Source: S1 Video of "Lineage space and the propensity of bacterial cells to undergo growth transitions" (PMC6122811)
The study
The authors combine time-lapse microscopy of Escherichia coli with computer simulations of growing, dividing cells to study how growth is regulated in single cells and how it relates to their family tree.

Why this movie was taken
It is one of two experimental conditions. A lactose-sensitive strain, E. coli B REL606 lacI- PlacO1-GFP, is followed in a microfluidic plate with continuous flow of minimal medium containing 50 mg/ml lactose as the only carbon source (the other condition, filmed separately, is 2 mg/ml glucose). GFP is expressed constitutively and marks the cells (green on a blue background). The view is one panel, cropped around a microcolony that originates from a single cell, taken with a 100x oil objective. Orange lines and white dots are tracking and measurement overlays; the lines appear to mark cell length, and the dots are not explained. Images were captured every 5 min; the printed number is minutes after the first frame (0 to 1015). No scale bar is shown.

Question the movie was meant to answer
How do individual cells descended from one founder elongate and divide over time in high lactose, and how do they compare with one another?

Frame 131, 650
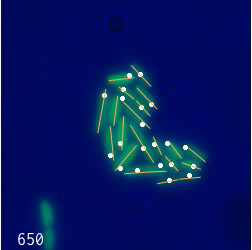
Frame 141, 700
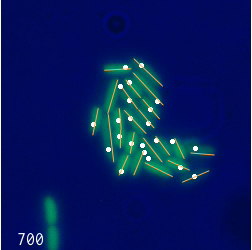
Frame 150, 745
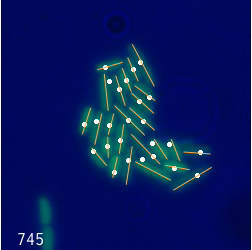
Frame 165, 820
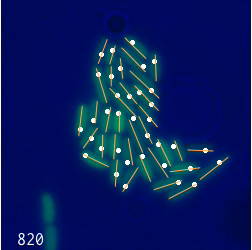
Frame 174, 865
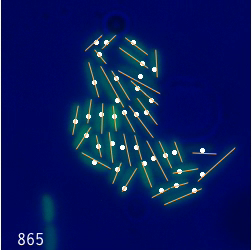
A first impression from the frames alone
A cell stalled for about 275 minutes starts elongating again. Seen: this short cell, born by 605, hardly changes length until about 880 and then lengthens by about half by 1015, well beyond the roughly 10 percent length error, while its close slow-branch relatives stay short. Inference: the high-lactose stall is reversible in single cells and recovery is cell-autonomous, since the flow did not change. This is a rare direct view of a slow-to-fast transition in a lineage that otherwise looked committed to slow growth.

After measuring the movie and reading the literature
A stalled bacterium starts growing again
In steady high-lactose flow, one E. coli cell that had barely lengthened for about four hours after birth began to elongate again while its two close cousins had slowed or stopped, so in this one cell the growth stall was not permanent.

First, what could not be tested: the cause, whether the cell ever divides again, local lactose supply, and repetition in a second lactose colony. The claim rests on one cell.

In this strain high lactose pushes some cells into slow growth or arrest, which the source paper models as irreversible. The reader saw one cell come back. It does.

The cell is born at 580 min, when a rod in the right arm divides; its sister is lost at about 675 min. I followed the survivor nearly frame by frame to the end, and an automatic linker gave the same track. Length stays close to 20 px, then climbs to 34-38 px. Where no dot hides a line end, growth from 685 to 820 min is 0.005+-0.019 per hour. A bend at 820-835 min to about 0.17 per hour beats steady exponential growth by about 50 BIC units. The reader's 880 min is about 45 min late.

Lengths were entered by hand, so I measured the GFP body away from the overlay: it lengthens from 23 to 35 px. Its total light rises 1.7-fold while cousins and rod dim, which argues against a tilted cell lying down; one earlier window is brighter and does not fit neatly.

The relatives differ from the reader's account. Two cousins born at 605 min grew to about 28 px, then slowed or stopped at about 800 min, just as this cell started. This suggests a cell-specific change. However, the gap to the cell below was already widening before the bend, so relief from crowding may have helped, even though the upper pole always faced open space.

How common is it? Of 11 automatic tracks with a 2 h stall and enough later data, 1 reached 0.2 per hour. That speaks against reversibility as a general rule. The glucose movie cannot test it.

Fig 2d gives the matching branch one slow colour, hiding the restart; S1 Fig overlays all traces. The text read stresses shifts to slower growth. The group's 2016 paper allows escape in a general scheme but makes it very slow for this strain. Transient slow growth in constant medium is known from RpoS pulses.

So: a real, single, partial recovery at about half the fast rate. What is left as new is one tracked restart under constant high lactose. A second colony, with a division after restart, would settle it.

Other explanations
1. Track swap (about 2%): rejected by near frame-by-frame following and the linker.
2. Line-drawing error (about 2%): lengths were entered by hand, but the GFP profile lengthens in parallel.
3. Tilted cell lying down (about 3%): tested; total light should stay constant, yet it rises x1.7 from 750-820 to 950-1015 min while both cousins and the rod dim. The 685-750 value (1823) is high and does not fit a clean series; neighbour glow is the likely reason.
4. Mechanical squeezing released (about 15% as a contributor): not excluded. The centre distance to the cell below rose from 16.5 to 18.1 to 19.9 px before and during the onset, which favours this rival. Against it: the upper pole faced open space throughout and the angle stayed at 66-70 degrees until 880 min, after the bend.
5. Local change in flow or lactose (about 15% as a contributor): edge cell; neighbours did not speed up, but local supply cannot be measured here.
6. Plain slow exponential growth: one exponential loses by 48-51 BIC units; the published figure nevertheless uses one rate for this branch.

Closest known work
Nearest opened: PMC4820279, same group, strain and lactose dose. Same: arrest in a subset of cells at 50 mg/ml lactose, and a general scheme that includes escape from arrest (tau_-2). Different: the limit applied to this strain makes escape very slow, persister survival was counted after lactose removal, and the passages read show no single cell restarting in constant lactose. Left as new: one tracked cell that does.
PMC6297224 (opened in part): E. coli in constant medium show prolonged slow-growth RpoS pulses; same kind of transient slow growth, different strain background and no lactose overload.
Abstract only: PMC3640066, stochastic resumption after a glucose-lactose shift; PMC4822139 and PMC11773413, resumption after stationary phase or starvation.

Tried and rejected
GFP half-maximum length merges with the cell below and is unusable in most frames; replaced by upper-pole gradient and lower valley, which fails in frames 137-142. Tracking of the glucose movie found mostly clock digits and fragments, so its null is not counted. Two 'tracks' of length 250 in a check are the frame border. My 2 h stall criterion is loose (16 of 19 tracks pass, including slow growers), so the 11 is not a count of true arrests. A second track reached 0.100+-0.012/h after its flagged stall, but one exponential fits it better, so it is not counted as a restart. Two short-listed upward bends had no BIC support (-3.1, 0.5). Searches: seven of ten used; no recovery under constant high lactose found.

